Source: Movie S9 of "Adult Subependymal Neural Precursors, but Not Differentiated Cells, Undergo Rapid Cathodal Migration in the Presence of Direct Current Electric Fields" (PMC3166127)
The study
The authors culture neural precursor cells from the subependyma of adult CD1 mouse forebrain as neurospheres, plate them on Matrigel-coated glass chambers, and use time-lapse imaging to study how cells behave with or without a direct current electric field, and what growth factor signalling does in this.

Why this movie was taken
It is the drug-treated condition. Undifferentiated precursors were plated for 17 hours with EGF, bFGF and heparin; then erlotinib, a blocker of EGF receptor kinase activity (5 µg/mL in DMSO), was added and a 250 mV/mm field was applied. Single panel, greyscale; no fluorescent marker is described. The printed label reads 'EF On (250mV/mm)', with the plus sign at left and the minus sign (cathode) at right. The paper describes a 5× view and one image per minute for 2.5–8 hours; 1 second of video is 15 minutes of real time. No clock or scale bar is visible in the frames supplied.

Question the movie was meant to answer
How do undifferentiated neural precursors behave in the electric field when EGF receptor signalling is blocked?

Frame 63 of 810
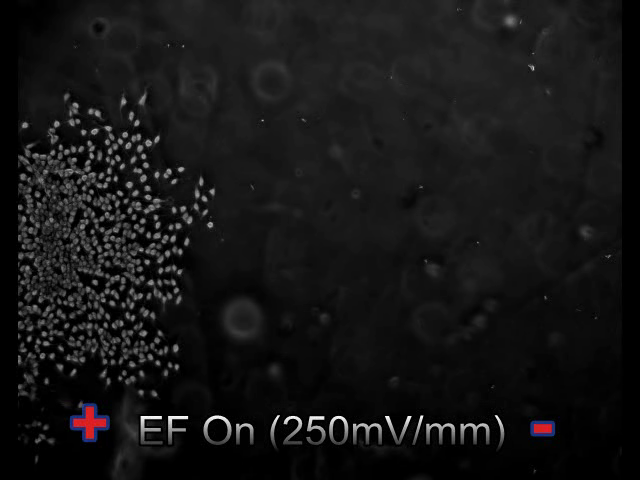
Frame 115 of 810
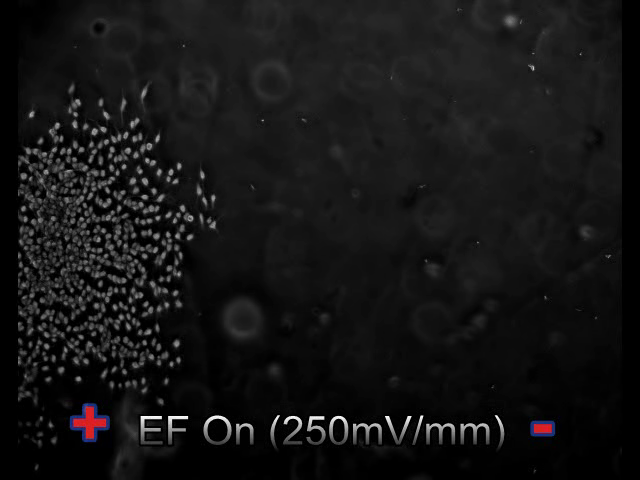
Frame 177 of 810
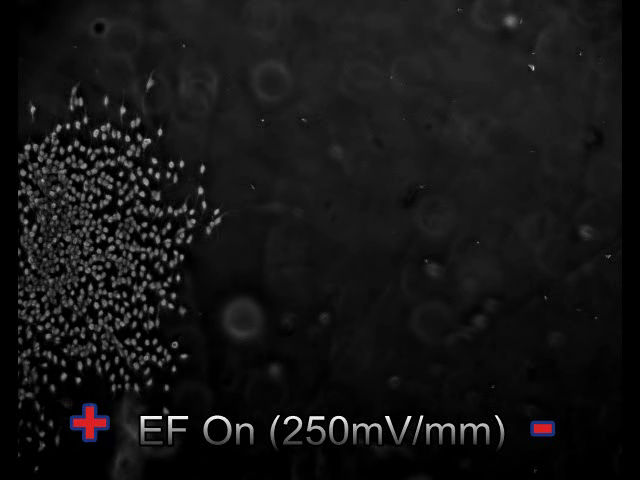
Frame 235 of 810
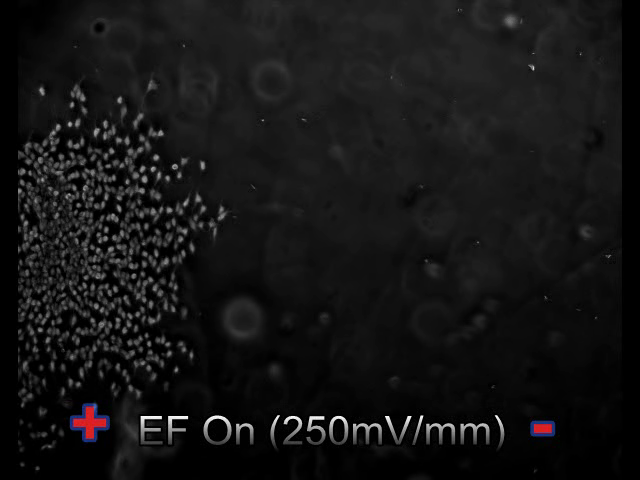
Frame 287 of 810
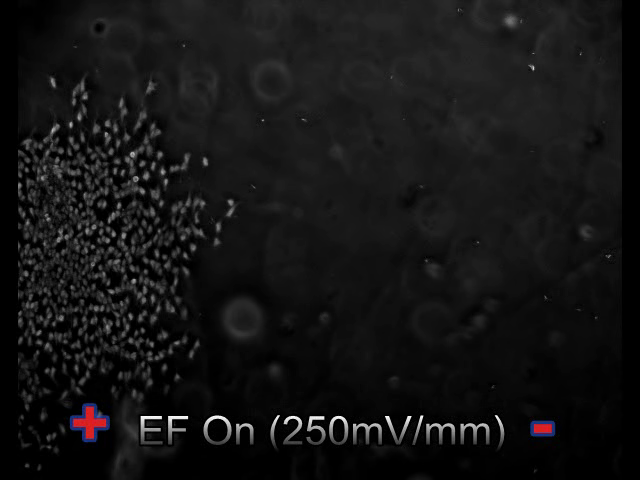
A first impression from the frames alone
Precursors align across the field with EGF receptor kinase blocked, though guided migration is weak. Seen: long axes look random at the start, are biased perpendicular to the field at the rim and flanks by about frame 115, and are perpendicular colony-wide by about 351. The bias appears where the free edge runs along the field and where it runs across it, so edge geometry alone doesn't explain it. Known: perpendicular alignment in electric fields occurs in other cells, including lung cancer cells [PMC3739739]. The notes report that alignment also grows in the study's untreated field movie but not in the no-field movie. Inference: sensing of the field axis, perhaps through the cytoskeleton, may be separable from the EGF receptor-dependent step that turns sensing into cathodal travel.

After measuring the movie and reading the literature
Drug-slowed neural precursors still turn across the field
In one movie of mouse neural precursor cells in an electric field with a growth-factor receptor blocked, the cells turned their long axes across the field and wandered about twice as far across it as along it, while drifting weakly toward the negative pole.

The decisive control, erlotinib without field, was not filmed, so cause is inferred. There is one movie per condition.

Neural precursors in an electric field normally run to the cathode; with EGF receptor kinase blocked by erlotinib they travel slowly. The first reader saw their bodies turn across the field. That is right for this colony. Order is 0.04 at frame 1, above zero by frame 47, 0.33 at frame 115 and 0.47 at frame 351 (234-314 cells per frame). Perpendicular axes rise from 37% of 255 cells to 63% of 250. Front and flanks turn first; the interior follows, 0.18 then 0.39. One axis at edges facing different ways argues against edge geometry. Debris and stage stay fixed. A gradient measure agrees to frame 443 but later halves.

Alignment also grows in 2 of 2 scored drug-free field movies: S1, 0.15 to 0.42-0.52, though one segmentation there showed no rise, and S6, 0.24 to 0.45. In the two no-field movies, S2 falls and S7 is near flat with a slight late shift the same way. Field-driven alignment that survives the drug is the best reading, about 70%.

Tracking adds that S9 cells spread about twice as far across the field as along it from kept frame 45 (n404), against about 1.0 without field. Drug-free S1 movers reach 1.35 late, so the bias is larger with the drug but not unique to it. Body axis matches the cell's own motion better than shuffled pairs, yet 63 observations of cells moving along the field had bodies just as perpendicular (0.49). Shuttling along the body axis is therefore a partial account; it may contribute to the tortuosity in Figure 8.

Cathodal bias is weakened, not lost: 137 of 183, 116 of 135 and 137 of 164 long tracks end nearer the cathode, and the paper stresses that speed falls more than direction. EGFR as the step from axis sensing to direction is not shown, and incomplete block is possible.

The paper reports perpendicular alignment for differentiated cells (Figure 3B); I found no statement for precursors or erlotinib. The nearest paper, on fibroblasts, reports perpendicular bodies, larger cross-field steps at low field and about 40 minutes to turn. Neural progenitors are cited as aligning at higher field, and lung cancer cells align without EGFR activation. What is left as new is the combination under EGFR kinase block, in one movie: a new case of a known kind.

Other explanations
1. Alignment from erlotinib or chamber/matrix texture, not the field (~15%). For: no erlotinib-no-field movie. Against: random axes at frame 1 after 17 h on the same Matrigel; rise within about 30 min; same axis in 2 of 2 scored drug-free field movies; in S1 the substrate streaks run along the field, the opposite way.
2. Colony spreading or edge crowding (~3%). Against: radial order 0.15 or less; front, flanks and interior share one axis.
3. Flow or heating with current (~7%). Untested for alignment; the paper's cross-perfusion test concerned migration, and that movie was not opened.
4. Residual EGFR activity is enough for alignment (~20%, a qualification of the main account). Cannot be excluded; no phospho-EGFR measurement found in passages read.
5. Early differentiation toward astrocyte-like cells (~5%). Figure S5 shows nestin-positive, largely GFAP-negative cells at 2.5 h; alignment is clear by ~1 h. Not excluded for the last hours.
6. Blur, drift, tracking error (<3%). Static debris fixed, drift ~0; a like tracker gives ~1.0 in S2.
7. First reader's stronger reading, that EGFR is the step turning axis sensing into cathodal travel: not shown. Cathodal bias persists in 137 of 183, 116 of 135 and 137 of 164 long tracks (windows overlap), and the paper plots directedness ~0.82 with erlotinib.

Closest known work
Nearest: PMC3608730 (opened in passages). 3T3 fibroblasts orient across the field and drift to the cathode; at low field the across-field part of path segments exceeds the along-field part, reversed at high field; orientation τ ~40 min; at least two pathways suggested. Same: alignment, cross-field motion with cathodal drift, time scale, two-pathway idea. Left as new: neural precursors under an EGFR kinase blocker.
PMC3739739 (opened in passages): CL1-5 lung cancer cells align perpendicular with no field-induced EGFR phosphorylation; cetuximab tested on electrotaxis; I saw no alignment measured under the blocker.
PMC4466259 (opened in passages): cites Ariza et al., neural progenitors aligned perpendicular at 437 V/m; original not opened. So alignment of neural progenitors is itself known.
PMC12193095 (opened in passages): model; many galvanotaxing cells align perpendicular.
PMC3397927 (opened in passages): PP1/NIPP1 steering; not the same result.
PMC9027426 (not opened, listing): afatinib and brain tumour galvanotaxis.

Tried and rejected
Envelope segmentation of relief-contrast movies: flat in S1 (0.12-0.15) and S2; I replaced it with bright-side segmentation because the eye sees vertical cells in S1, a choice made after seeing the first result. Local-moment orientation during tracking: values near 0.1 and no difference between along-field and cross-field movers (0.09 vs 0.08 and 0.13 vs 0.08 in the last windows); clipped by neighbours, replaced by matching tracks to segmented cells. S1 motion ratio with all seeds was dominated by static droplets; repeated with movers only. S4 not scored (sparse). Field-off decay, field reversal (S5) and perfusion (S8) not tested: movie limit reached. Body axis as the sole guide of travel was rejected by the 63 along-field observations with body order 0.49.

